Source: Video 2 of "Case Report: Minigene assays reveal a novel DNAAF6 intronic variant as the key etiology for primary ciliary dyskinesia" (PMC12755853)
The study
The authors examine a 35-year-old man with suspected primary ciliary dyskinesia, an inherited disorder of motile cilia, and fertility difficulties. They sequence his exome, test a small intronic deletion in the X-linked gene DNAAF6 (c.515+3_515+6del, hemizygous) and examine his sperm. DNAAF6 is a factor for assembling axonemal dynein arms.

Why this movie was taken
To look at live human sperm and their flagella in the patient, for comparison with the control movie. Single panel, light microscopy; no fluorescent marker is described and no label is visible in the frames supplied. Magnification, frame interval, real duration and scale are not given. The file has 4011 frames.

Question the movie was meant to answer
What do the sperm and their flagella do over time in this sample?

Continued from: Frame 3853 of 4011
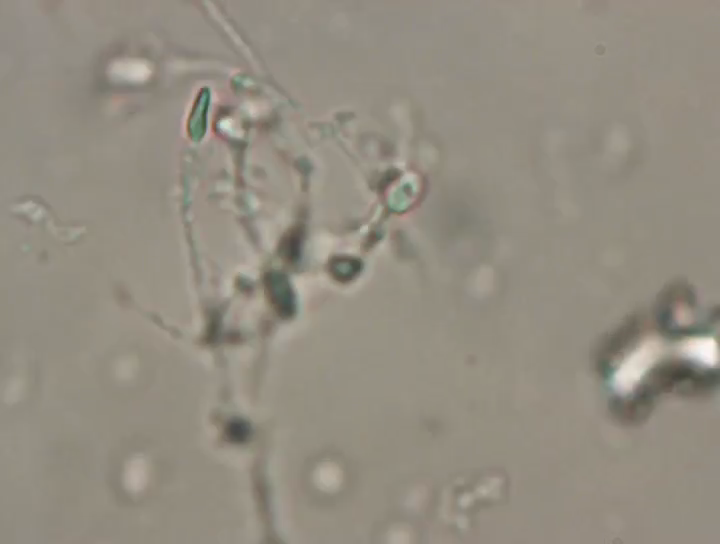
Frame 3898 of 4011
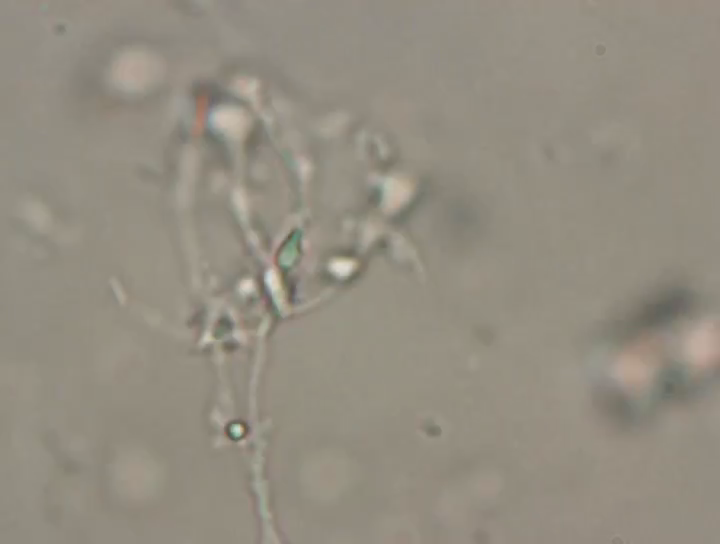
The sperm in this aggregate remain immotile: the narrow head's tail and the neighbouring strands keep their lines while focus is nearly steady, and the same courses reappear after a larger refocus. The fixed scene may include repeated frames, so that stillness counts for less than its length suggests. The changes in head brightness and the crystal's blurring come from focus.

The deeper or shallower plane shows that the clump is three-dimensional. A dark mass in its centre resolves into a tapered, head-like body, with a strand running from its narrow end back toward the outer heads. An elongated body beside it may be another head. My reading that the cells converge by their tails therefore needs correcting: some heads probably lie inside the tangle, making the attachment mixed head and tail. The round mass behind the oval head stays compact, still fitting cytoplasm or another cell.

Such mixed sticking suits passive aggregation, though antibody-mediated agglutination is possible too. It does not separate failed dynein from death.

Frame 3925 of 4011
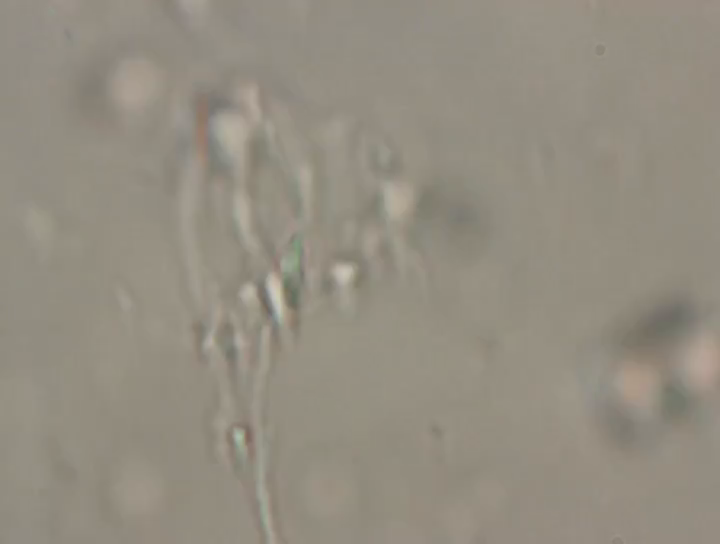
The sperm in this aggregate still generate no visible bend. The narrow head's tail and the strands beneath it return along the same courses each time the focal plane passes through them. Because these views clearly differ, they are better evidence of immotility than the possibly repeated frames before, though a small twitch could be missed during refocusing.

The focal sweep also brings out more cells. The elongated body in the tangle becomes a smooth, sharply bounded oval of head size, which supports reading it as a second inner head. A blurred body outside the clump resolves into an oval with a thin strand leading to it, so it may be another attached sperm. The mass behind the outer oval head also looks smooth-edged, leaving cytoplasm or another head possible.

At the end, cells and crystal shift and smear together while a spot in the optics stays put: the stage or preparation is moving. Mixed sticking of immotile sperm still fits failed dynein or death.

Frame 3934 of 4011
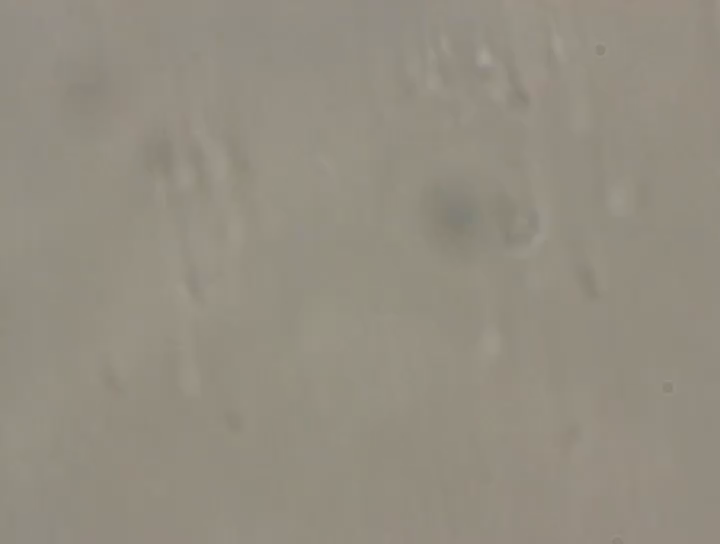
The sperm of the aggregate have been carried out of view, not dispersed or swum away. The crystal-like object has gone with them, while small dark spots in the optics stay sharp and in place, so the stage has probably moved to another part of the preparation.

The material now in view is sparse and out of focus. A loose group of roughly parallel strands and several short elongated bodies could be sperm heads and tails or debris. Their shared streaking direction is what motion blur produces, so it should not be read as cells aligning or swimming together. A rounded body with a partial bright rim could be a round cell, a cytoplasmic vesicle or a coiled flagellum. The dark smudge beside it was already in that place before the move, so it is probably in the optics and not an attached head.

No flagellum can be followed here, so this interval adds nothing for or against failed dynein function.

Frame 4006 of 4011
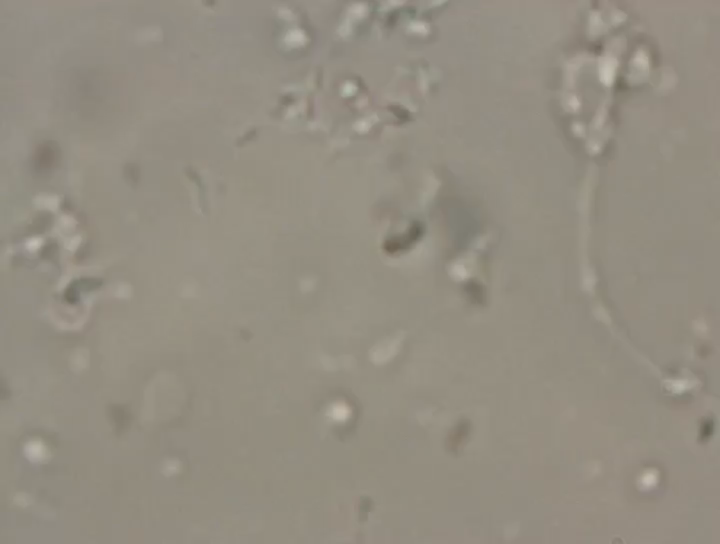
The one flagellum-like filament in this last field shows no beat. It comes into view as the stage shifts, then keeps its single smooth curve through three sampled moments while it, the granular clumps and a compact faceted body move together the same way. The motion is therefore the stage's or the preparation's, not swimming.

The filament joins a vesicle-filled clump to a small body that turns from dark to bright with focus. That body could be a head or debris; because the filament looks thicker toward the clump, its head could instead lie inside. The clumps are probably degenerating round cells, shed cytoplasm or debris. The parallel strands of my last note do not reappear, so they were probably motion blur.

Across the movie, no clearly viewed sperm has beaten, even where long tails were built. That fits lost dynein force, but viability staining and axonemal dynein labelling would be needed to separate it from cell death.

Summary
Human sperm swim when axonemal dynein arms slide neighbouring microtubule doublets and the flagellum turns that sliding into travelling bends. DNAAF6 helps pre-assemble those arms, so its loss should leave a tail with too little motor force. No clearly viewed sperm beat in this movie. The first cell kept one shallow tail curve from frame 1 until it left view before frame 649. Two sperm near an aggregate (about frames 827–1450) were carried head-first, tail-first and head-first again by up to about two head lengths, in step with loose bodies and past bodies fixed to the glass, their tails hardly changing shape. Anchored sperm (about frames 2179–2548 and 3061–3835) held still while blurred bodies drifted past. A joined group (2549–2591) and a mixed aggregate beside a probable crystal (3844–3925) kept their lines through refocusing, and the last flagellum-like filament (to frame 4006) kept its curve. Large displacements came from flow or stage movement. Tails could be followed for about five to more than seven head lengths, so an axonemal scaffold was probably built.

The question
The sperm stay immotile: no flagellum in clear view forms a travelling bend, and no cell swims. The companion control movie, apparently from the same microscope, shows what would have been seen otherwise: some sperm swim head-first past still ones by about two head lengths between successive samples. That supports reading this movie as the patient's, beyond file number alone. The movie answers what the sperm do fairly clearly, but why only partly. The best evidence is frames 1–505, the drifting pair at 1009–1450, and the anchored cells at 2179–2548 and 3061–3835. Frames 649, 2557 and 3934 are smeared by stage movement and add nothing. Repeated frames and an unknown frame interval mean small or rare twitches could be missed. Failed dynein function fits: sperm of two other DNAAF6-mutant men had impaired motility and no detectable outer-arm intermediate chains (PMC7909641). Both also had reduced sperm vitality, so cell death, ATP depletion and adhesion are not excluded. The movie cannot show the variant's effect on DNAAF6.

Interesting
1. Tails were built, but perhaps not to full length. The one tail followed to a faint tip (frame 1) is five to six head lengths, against eight to ten for two control tails; others reach at least six (frame 1436), more than seven (frame 2325) and about five (frame 3018) before they are lost. Dynein-assembly mutants, including DNAAF6, have shorter sperm flagella on average (PMC7909641). I am fairly confident of the measured lengths, but a coil at the loop or an unfocused tip could explain the short one, and a few cells prove no trend. Tail measurements on many stained sperm against controls, electron microscopy and dynein-arm immunostaining would test this; viability staining, and ATP reactivation of demembranated sperm, would separate dead or energy-depleted cells from motor failure.

2. Several sperm have material at the neck or along the tail (frames 1009, 2179, 2518). It could be cytoplasm left by incomplete spermatid remodelling, or degeneration or adhering debris. I am moderately sure it is attached, but unsure what it is. Membrane and mitochondrial staining, with electron microscopy, could identify it.

3. Heads and tails stick together in clumps (frames 3844–3925). This could be passive aggregation of immotile cells or antibody-mediated agglutination; the nearby probable crystal hints at an aged sample. I am confident of the clumping, not its cause. Antisperm-antibody tests and fresh samples examined over time would help.

